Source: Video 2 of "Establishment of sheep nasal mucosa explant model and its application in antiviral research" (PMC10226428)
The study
The authors culture 8 mm round pieces of nasal mucosa from healthy 6-month-old lambs on transwell membranes, mucosal surface up, at an air-liquid interface (37°C, 5% CO2, medium changed daily). They assess the state of the tissue over days in culture, then use it to study virus infection and nasal bacteria.

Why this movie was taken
It appears to belong to the basic checks on cultured explants. An explant was folded so that its ciliated surface faced outward, and the folded edge was filmed by ordinary light microscopy. There is no fluorescent marker; colours are those of transmitted light. Single view, no labels. The file has no descriptive caption; explants were filmed at different culture times, and which time this file shows is not stated, nor is any treatment. Frame interval, playback speed and scale are not given; the file has 150 frames.

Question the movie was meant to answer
Is there any ciliary movement along the folded edge of the explant at this time in culture, and if so, where and of what kind?

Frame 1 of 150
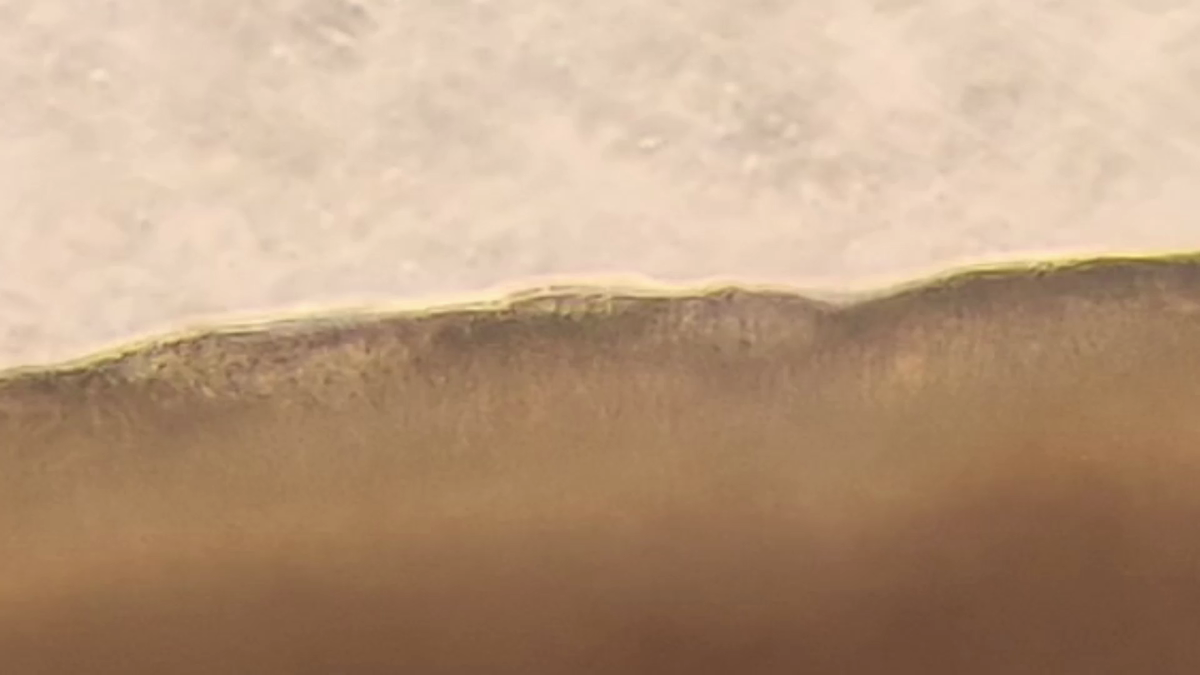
The tissue is lamb nasal respiratory mucosa, folded so that its airway surface forms the outer edge. In this type of mucosa, the lining is a pseudostratified epithelium of ciliated cells, mucus-secreting goblet cells and basal progenitors, resting on a vascular, gland-bearing lamina propria. Each ciliated cell carries hundreds of motile cilia, in which axonemal dyneins burn ATP to slide microtubule doublets and bend the shaft, typically several to more than ten times a second. Neighbouring cilia couple through the surrounding fluid into metachronal waves that carry mucus and trapped microbes away. Beating therefore tests whether cultured cells keep intact axonemes, energy supply and apical surfaces, which matters before using the explant for infection.

At this moment the mucosa presents a continuous, gently undulating surface with one shallow dip and no obvious gap or shed sheet of cells. Fine striations run roughly perpendicular to the surface just beneath it, probably tall columnar cells seen side-on, while the deeper tissue is too thick to resolve. A thin fringe borders the edge and could include cilia or mucus, but refraction at the tissue boundary would look similar. Individual cilia are not resolved, and a single frame cannot tell beating cilia from still or lost ones.

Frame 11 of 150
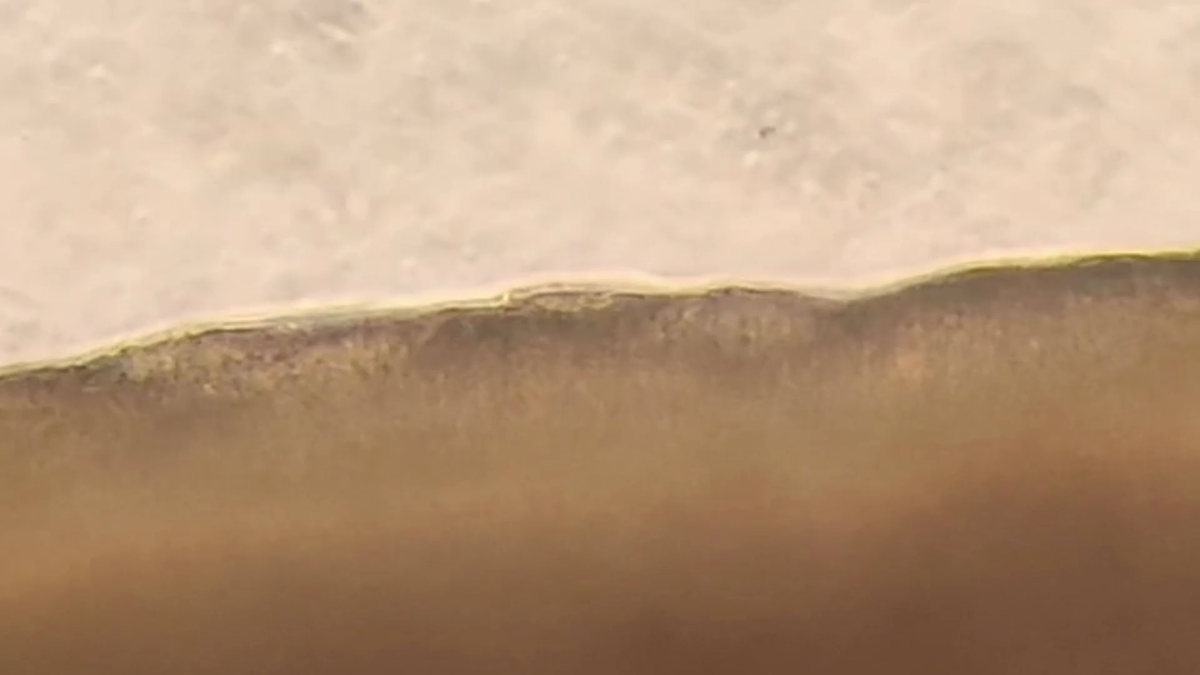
Cilia on the mucosa are very probably beating already. The fringe flickers along the slope before the small shoulder, on the shoulder itself and on the low rise after it, while the deeper tissue stays quiet. The flicker is organised: a dark or pale point reappears one frame later slightly farther from the dip, so crests run along the surface in one direction. Refocusing would change the whole edge at once, and compression has no reason to produce a shared direction of travel. Crests that pass along neighbouring sites are what phase-shifted beating produces, though individual cilia are not resolved.

The explant keeps its shape. Tissue and background creep together by a small amount, so it is neither contracting nor shedding its lining.

In the fluid, a dark particle comes into view late in the interval and drifts roughly parallel to the epithelium, toward and beyond the dip, opposite to the crests. It is probably mucus or a shed cell fragment. Ciliary pumping could carry it, but so could passive flow in the dish; a single particle well away from the surface cannot separate these.

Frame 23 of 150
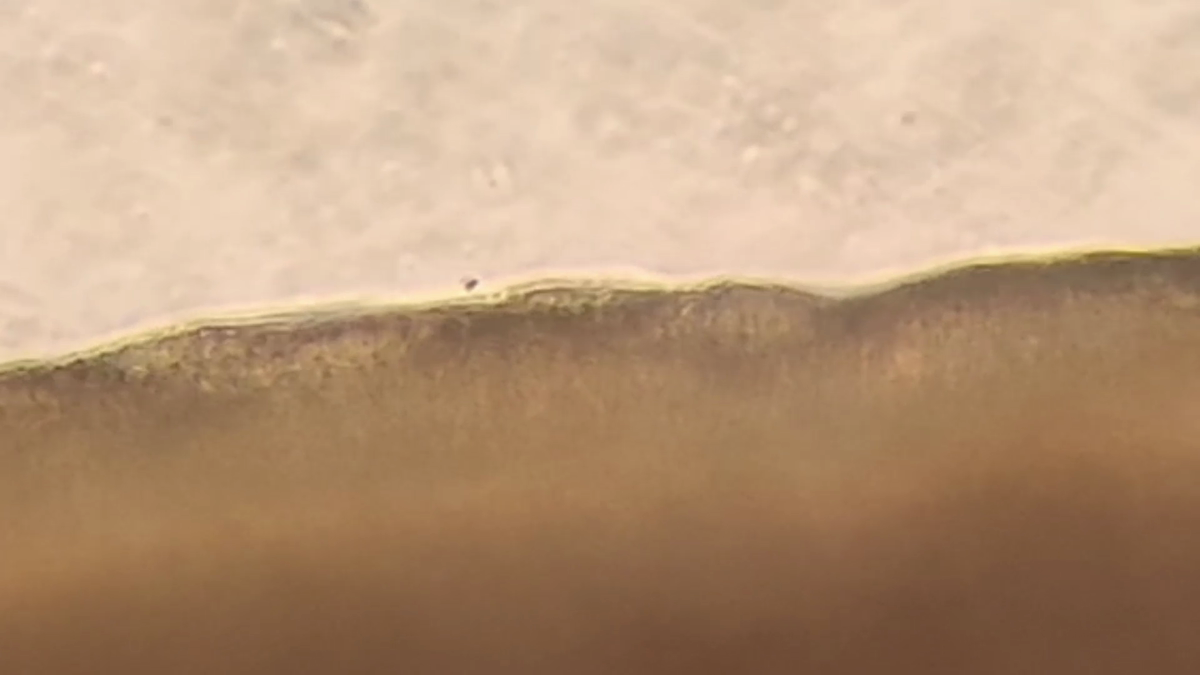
The epithelium is probably driving fluid along its surface: a small fragment now travels in the fringe itself, always toward the shoulder. It advances nearly evenly, rises slightly off the surface and turns from bright to dark, so it is probably tumbling mucus or cell debris. Particles farther out move the same way at roughly four-fifths of its pace. The whole scene creeps only slightly, far too little to explain this transport.

That ordering matters. Flow past an inert wall should be slowest beside it, whereas beating cilia make the adjacent layer a fast one. Particles at different depths could still mislead.

Fringe crests on the slope continue to run the opposite way to the fragment. Waves that travel against the flow are the classic antiplectic pattern described for respiratory cilia immersed in medium, as this piece appears to be; in sheep trachea under an air-exposed mucus layer, waves instead ran with the transport (PMC8827335). The fragment's steady glide fits many phase-shifted strokes averaged together. Single strokes are not resolved.

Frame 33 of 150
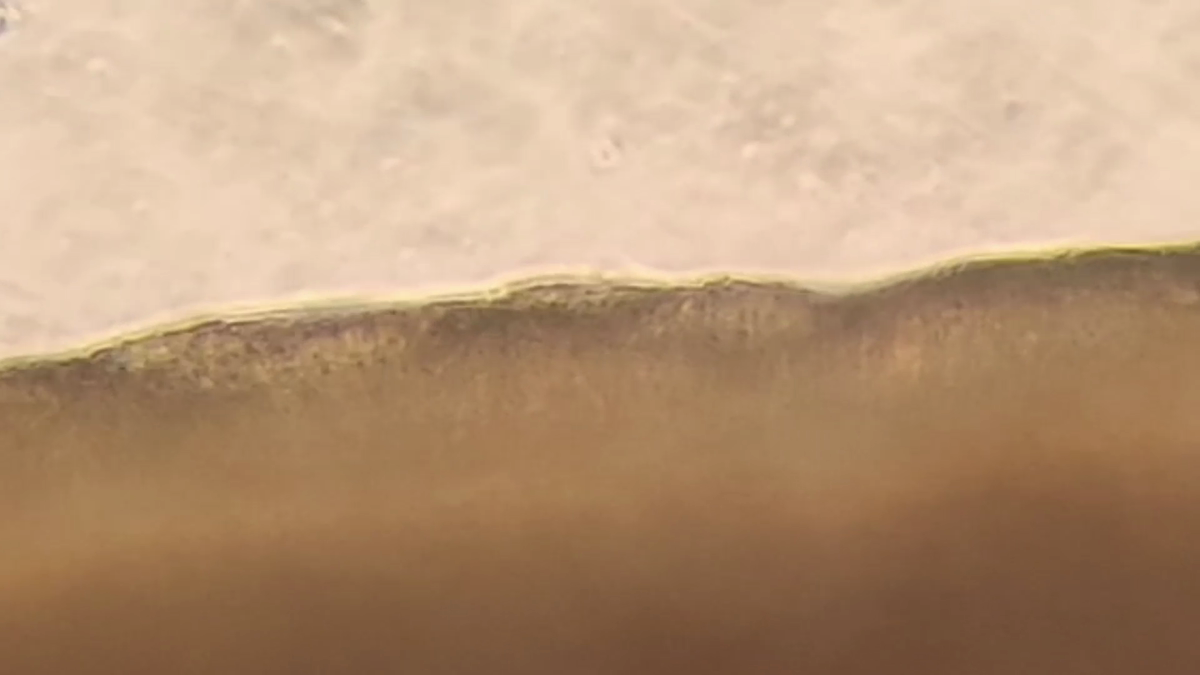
The surface-layer fluid keeps moving in one direction, and the fragment near the fringe is carried over the shoulder without sticking, stalling or rocking back. It follows the rising contour and becomes pale, probably leaving focus, but can still be followed beyond the shoulder. Mucus anchored to the epithelium would probably have caught or slowed it, so it is likely riding in fluid just above the ciliary tips.

Two particles farther out, one bright and one dark, move the same way at about nine-tenths of its pace. The speed gap is now small and is weak evidence by itself for a layer driven from the surface; a broad beating surface and general drift could both give nearly uniform motion over this depth.

The fringe speaks more directly. On the slope before the shoulder, crests still pass from point to point against the direction of transport, and the shoulder flickers as strongly as before. Particles dragged passively along the edge could not make markings that run upstream, so beating cilia are the better explanation.

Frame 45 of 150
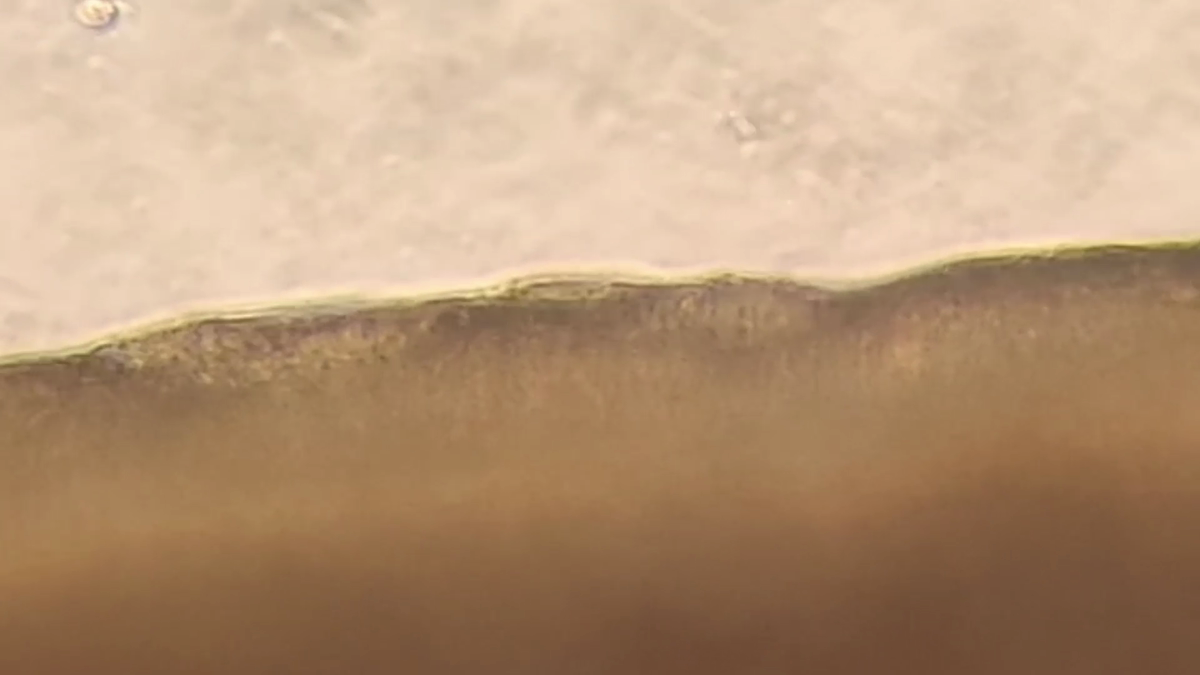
The fluid over the mucosa now moves in three graded layers, fastest beside the epithelium. The fringe fragment, pale but traceable, crosses the low rise after the shoulder and reaches the dip. The bright fragment at middle distance covers about nine-tenths of its distance. A rounder, refractile body, probably a shed epithelial cell or small clump, enters about twice as far out and covers about three-quarters. It therefore moves at a little over four-fifths of the bright fragment's pace. Tissue and background creep together only slightly, far less than any of these bodies.

Flow that weakens away from the epithelium is what cilia pumping at the surface would produce, and the reverse of a current dragged past a still wall. Depths are unknown, and a body near the dish floor would also lag, but three tracers in the same order make coincidence less likely.

The lining shows no contraction or shedding. Its fringe keeps flickering at the slope, shoulder and rise; in this interval the upstream crests are clearest on the rise and toward the far end of the fold, and hard to follow on the slope.

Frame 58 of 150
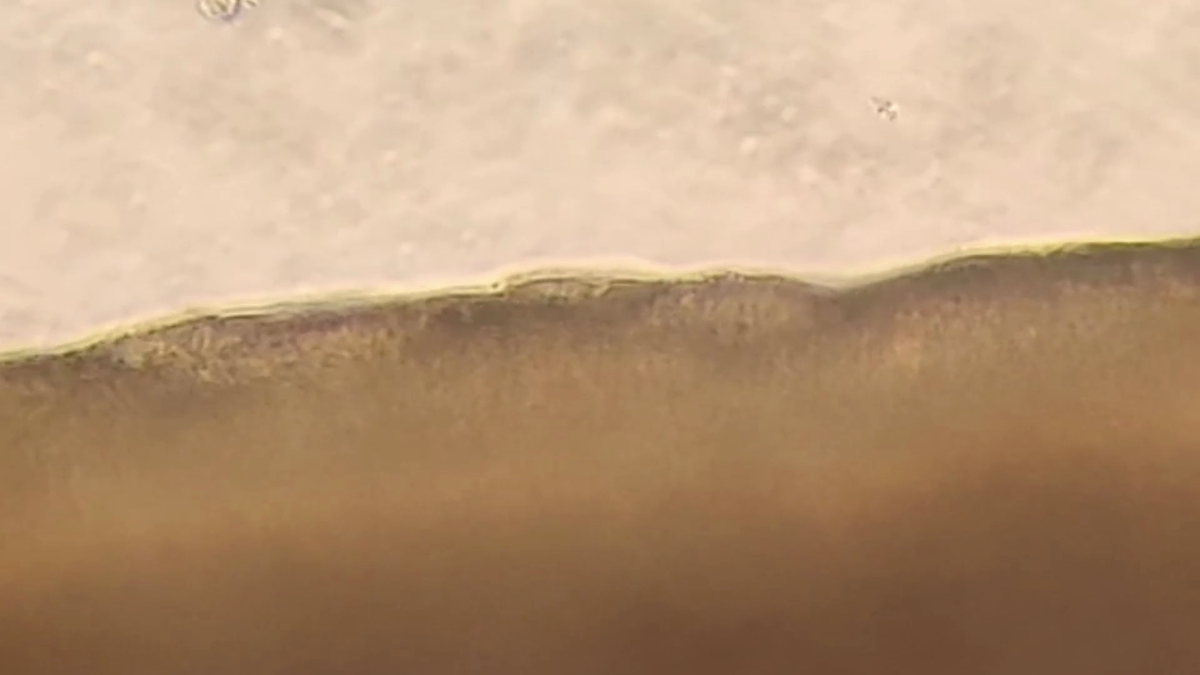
The current past the dip remains fastest beside the epithelium. The fringe fragment, now very pale, lifts slightly off the surface over the dip and moves up the far fold, where it is almost lost. The bright middle-distance fragment covers about four-fifths of its distance, and the refractile body, about twice as far out and starting to leave the view, about seven-tenths. The gap between the two outer bodies alone is small, close to nine-tenths, so the near-surface tracer is what reveals the gradient. The bright fragment turns from elongated to compact and lobed, so it is probably tumbling.

A beating sheet that entrains the fluid above it explains this ordering better than settling flow or convection, which would be slowed at the tissue, though depths remain unknown.

The mucosa itself holds its folds and lining. A tiny notch where the shoulder begins sharpens and softens repeatedly, and on the slope, rise and far fold crests again run against the current. This is what beating cilia or mucus moved by them would show, even though no single stroke can be traced.

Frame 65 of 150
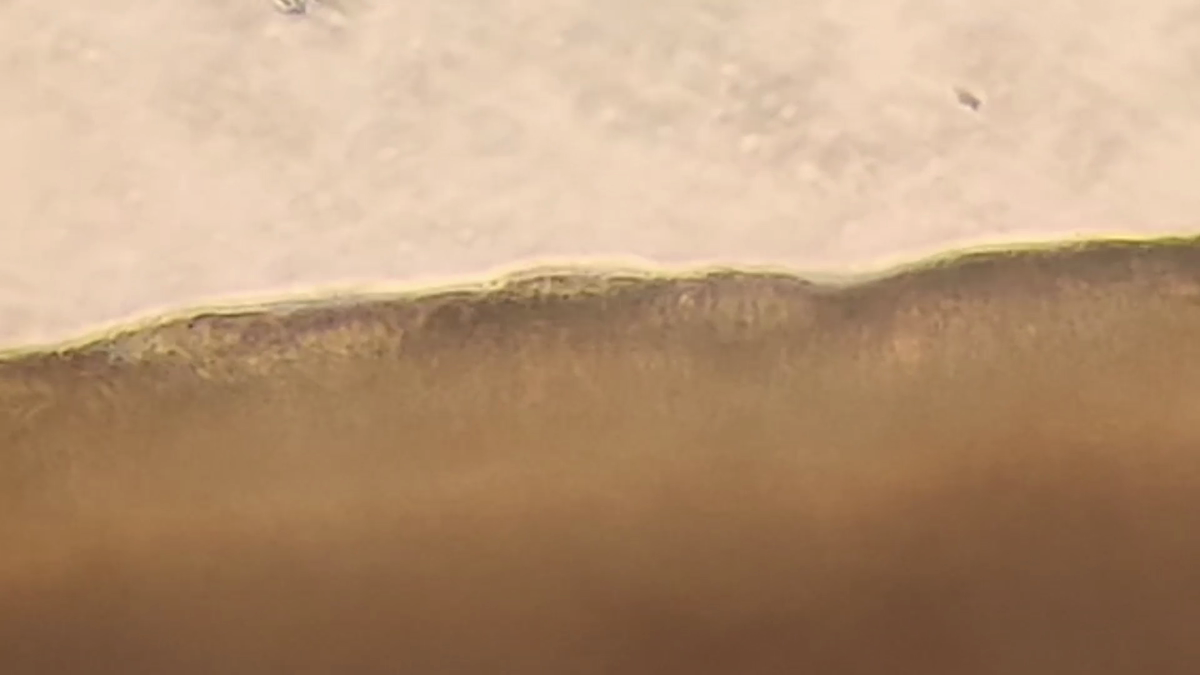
The fluid over the mucosa keeps flowing one way, with no sign of reversal or stalling. The middle-distance fragment passes the dip and turns from bright and lobed to dark and compact, which fits continued tumbling or a change of focus. Its path tilts with the rising fold beneath it, as a current following the tissue contour would. The refractile body farther out, still partly in view, covers about four-fifths of that distance, so the outer fluid still lags. Both advance in the same uneven steps; irregular frame timing explains that more simply than pulsed flow.

The epithelium holds its shape while its surface stays busy. At the shoulder and on the low rise after it, crests in the fringe pass against the current. On the slope before the shoulder, fine mottling just beneath the surface shimmers without net displacement, while deeper tissue at the same brightness does not. Cilia beating on the curved near face of the fold, seen partly from above, would do this. Single cilia are not resolved.

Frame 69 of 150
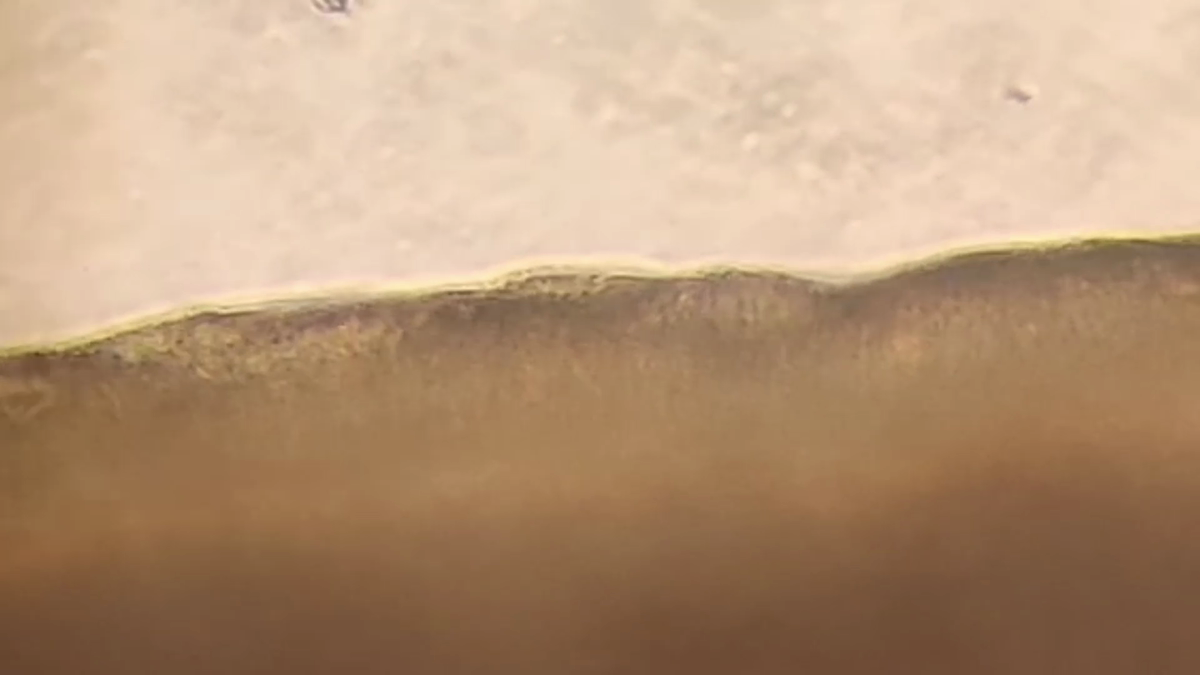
The current over the mucosa continues in the same direction. The middle-distance fragment, now beyond the dip, moves on with a slight outward tilt over the rising fold. The refractile body, still partly in view, covers a little over four-fifths of that distance, close to the ratio I noted last time.

The epithelium stays in place and its surface keeps flickering at the same strength. On the slope well before the shoulder, pale, roughly cell-sized patches hold their positions while fine specks within and between them change from frame to frame. Ciliary tufts beating on the near face of the fold would do this, and the specks at the edge again tend to step against the current, though these few frames are too short to test that alone. A passing shade darkens the end of the view beside the foot of the slope and makes a loop-like strand below the surface stand out. Because it dims tissue and fluid together, it comes from the lighting and not from the mucosa.

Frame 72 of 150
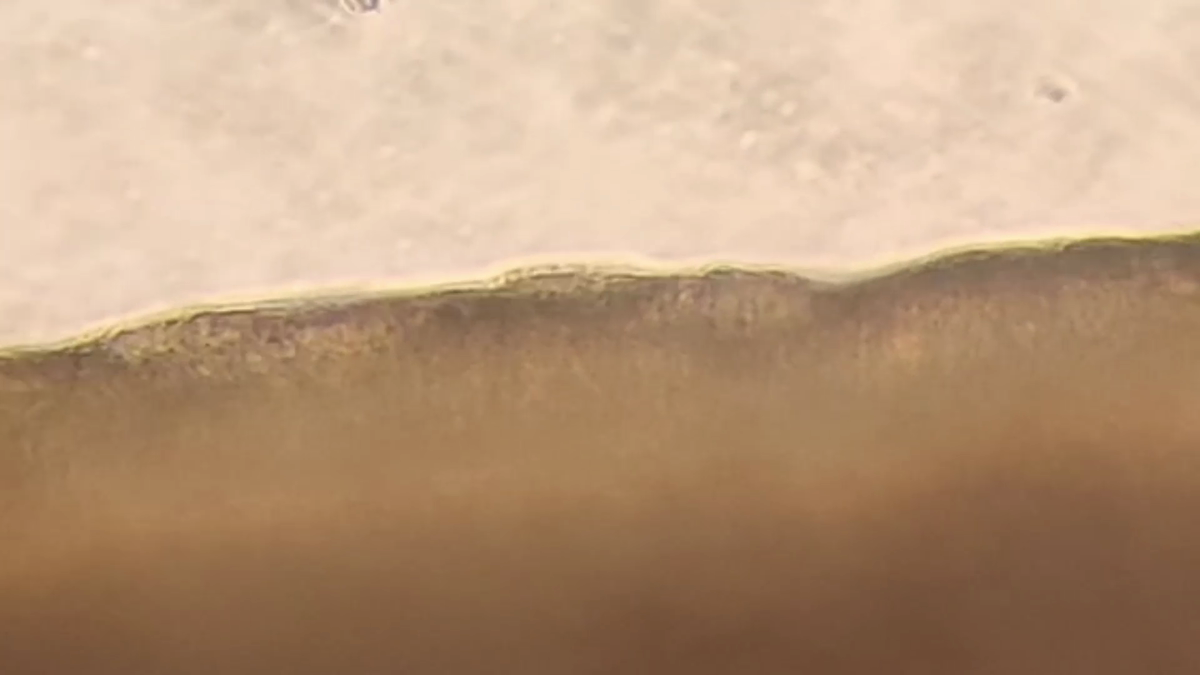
The epithelium on the slope before the shoulder keeps up its fine activity in this very short interval. Dark specks among the pale, cell-sized patches rearrange from frame to frame, as strongly as before, and the edge above them resolves into finer, slightly stepped lines. A shift in focus is an unlikely cause, because the fixed background specks and the slope tissue show no matching lasting change in sharpness. The loop-like strand fades as the shade at that end of the view withdraws, so it reports lighting and not a change in the tissue. The patches may be the apical ends of epithelial cells on the curved near face of the fold, which would fit an intact lining with cilia moving above them; single cilia are not resolved.

The current continues the same way past the shoulder, and the refractile body covers roughly four-fifths to nine-tenths of the fragment's distance, too short a stretch to refine the ratio. The fragment now looks paler-centred, which tumbling or refocusing would explain.

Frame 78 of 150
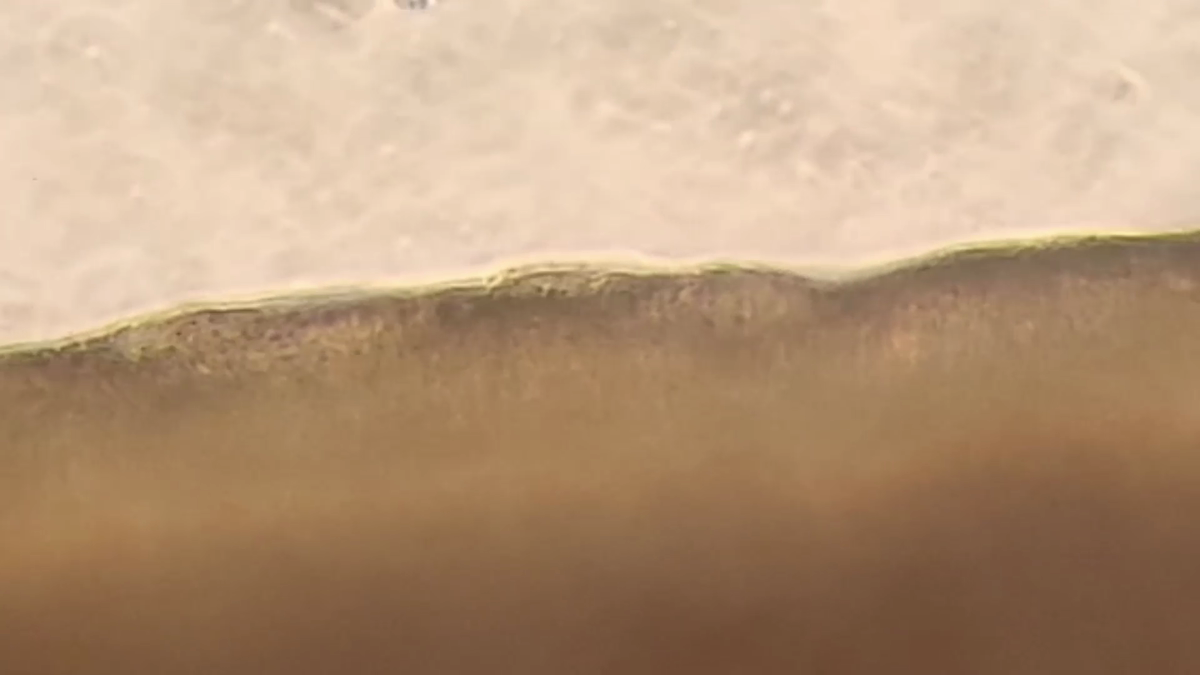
The epithelium on the slope before the shoulder is very probably carrying beating cilia on its near face. A small patch just under the edge at the foot of the slope switches between pale and dark more than once without moving, and dark specks among the neighbouring cell-sized patches rearrange from frame to frame, while the fold's outline and the deeper tissue keep their form. Along the slope, shoulder and low rise, the changes are not random: they pass from point to point against the current. The view brightens overall as well, but that is slow and affects everything, so it cannot account for local, travelling flicker.

The current continues unbroken past the dip. The fragment turns from compact and dark to pale and elongated, probably tumbling or leaving focus. The refractile body farther out covers about four-fifths of its distance, so the outer one has now lagged over several intervals. That is compatible with fluid driven from the ciliated surface, although their depths are unknown.

